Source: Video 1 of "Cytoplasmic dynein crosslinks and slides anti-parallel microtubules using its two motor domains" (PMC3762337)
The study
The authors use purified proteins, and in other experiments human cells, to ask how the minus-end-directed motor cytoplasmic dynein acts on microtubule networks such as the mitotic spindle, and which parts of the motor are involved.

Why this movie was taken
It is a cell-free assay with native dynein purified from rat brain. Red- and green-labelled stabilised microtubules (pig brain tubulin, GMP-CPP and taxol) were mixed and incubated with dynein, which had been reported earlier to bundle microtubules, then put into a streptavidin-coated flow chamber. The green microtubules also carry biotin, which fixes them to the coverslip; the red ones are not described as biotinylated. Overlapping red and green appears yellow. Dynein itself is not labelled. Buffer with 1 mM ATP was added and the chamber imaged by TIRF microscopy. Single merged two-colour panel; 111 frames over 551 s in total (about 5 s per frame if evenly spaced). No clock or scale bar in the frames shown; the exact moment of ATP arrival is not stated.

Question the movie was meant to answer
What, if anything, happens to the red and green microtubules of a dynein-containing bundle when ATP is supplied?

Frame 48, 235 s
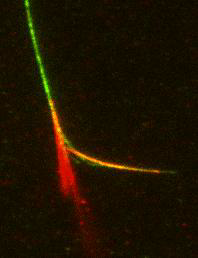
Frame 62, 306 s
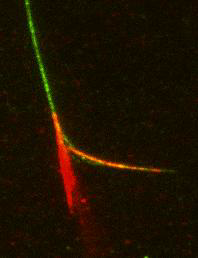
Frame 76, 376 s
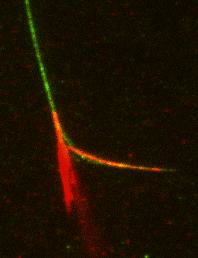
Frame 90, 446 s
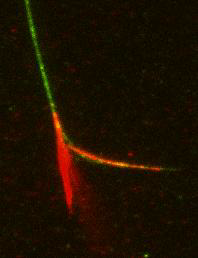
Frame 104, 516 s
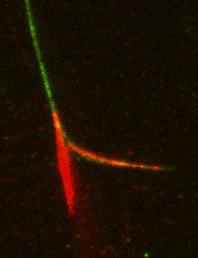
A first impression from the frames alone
Dynein-driven sliding arrests with overlap remaining, and the cargo then stays attached for almost five minutes. Frames: after the advance at 235-245 s the trailing edge all but stops by about 260 s, still above the bend, and stays there to 551 s. The cargo neither runs off nor is released. Knowledge: a motor that only steps and lets go should slide cargo off a track of suitable polarity or lose it. Inference: bridges in the short overlap may reach a force balance with opposed dyneins, non-stepping bridges, a snag or missing track. Native dynein might thus have a built-in state that holds without sliding, which would matter for keeping overlap in spindles.

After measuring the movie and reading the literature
Dynein-driven sliding stops while filaments still overlap
In the one brain-dynein bundle filmed, sliding filaments stop after about four minutes while still overlapping their track and stay attached for five more minutes; the paper already reports such early stops for single filament pairs, and the cause here is untested.

What cannot be tested comes first. The movie has one bundle, no second ATP addition, no labelled dynein and no polarity marks, so why sliding stops is untested. What follows is one arrest in one native-dynein bundle.

The bundle is a green microtubule track, fixed to glass, crosslinked by brain dynein to red microtubules that can move. After ATP, red filaments slide down the long arm and leave the track at a bend as straight prongs. The first reader noted that sliding stops with overlap left and the red group stays attached. That is correct.

After removing about 10 px of image drift, the trailing end advances at 0.43 px/s, then 0.29 px/s (roughly 40 nm/s overall), bursts at about 1.1 px/s in frames 48-50, and stops near row 111. Over 260-551 s it moves at 0.006 px/s, and over the last 100 s not measurably. Some 3-4 um of overlap remains, and short-prong brightness does not fall.

Several measurements complicate this. The burst follows a refocus. The last-moving end stops level with a red step that was already there, and red nearer the bend hardly moved even before, so part of the cargo may have stopped earlier. The hold is not perfectly still: the edge creeps about 3 px, slips back about 2 px between 341 and 371 s, then creeps again, while green track and side arm do not. The prong tip co-varies (r = 0.73) but is noisy and shares an early trend.

I favour a local hindrance near the bend (40%), over a long pause intrinsic to native dynein (30%), opposed dyneins (15%) and ATP loss or photodamage (10%). The side arm slowing earlier and stopping about the same time counts somewhat for the last.

Video 3, native dynein on a single pair, also stops with track ahead, for at least 70 s: 1 of 1. Of four yeast-motor movies, one settles with overlap left, one is still moving and two run to or nearly to the track end. So no clean native-versus-minimal difference is shown.

The paper states that rat dynein frequently pauses before the track end (Figure 2B). Figure 1E ends about when this hold begins, so the bundle hold is unplotted. PRC1-Kif4A also leaves stable overlaps after sliding. This is another case of a known kind. Fresh ATP during the hold, on polarity-marked tracks, would separate obstacle from force balance.

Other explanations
1. Long pause intrinsic to native dynein (non-stepping bridges, weak processivity). For: the authors report frequent pausing before the track end; Video 3 repeats it, 1 of 1. Against: does not predict the last mover stopping level with another group; Video 2, yeast motor domains, also settles with overlap. About 30%.
2. Force balance between opposed dyneins in a mixed-polarity bundle. For: bundles are unsorted; creep and slip-back. Against: polarity and motors unlabelled; the fastest stretch comes just before the stop. About 15%.
3. ATP loss or photodamage. For: 1 mM ATP, no regeneration mentioned in the passages read; speed falls from 0.427 to 0.287 px/s before the burst; the side-arm red tip also slows from about 100 s and is still from about 240 s. Against: the burst, and later creep. About 10%.
4. Artefact of drift, refocus or saturation. Drift corrected, post-refocus saturation in the overlap 2-5%, edge sharp for 300 s. About 5% for the arrest; the burst at frames 47-50 is less safe because it follows the refocus.

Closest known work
Nearest: PMC3762337 (source, opened): same motor, stop before the track end with overlap kept, in single pairs. What is left as new is only that it occurs in a bundle, lasts about five minutes, and shows a small slip-back, in one event. PMC6200392 (opened in part): PRC1 and Kif4A slide antiparallel microtubules, then stall with a stable overlap for the rest of the experiment through end-tag collision; 5% stall earlier, possibly from non-specific surface effects; different motor plus a crosslinker. It cites kinesin-14 with stable overlaps (Lansky 2015, Braun 2017; not opened). PMC11812572 (opened in part): dynein/dynactin/NuMA moves microtubules on immobilised ones; no matching arrest in the passages read. PMC5992172 and PMC7244531 seen as search results only.

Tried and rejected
Residual drift as cause of the arrest or slip-back: rejected; green and side-arm red do not shift with it around the slip, though side-arm green reads -0.7 px in frames 102-111, so late changes below 1 px are not trusted. Last mover running on hidden beneath a static set: not supported, as its intensity beyond row 114 is not lost in frames 53-58; but excesses of 100-158 near rows 128-136 at frame 51 (about 2 SD) mean a minor part may have gone on. Gradual slow-down to a stop: not seen as such, although speed drops before the burst. Rigid gluing of the prong: not supported; a soft snag is not excluded. Interior speckle (-1.7 px) as proof of rigid slip: not accepted, its window contains the edge. Preferred final overlap length: not testable with one event. Fresh ATP, motor label, polarity: not testable here. A detrended edge-tip correlation was not run.

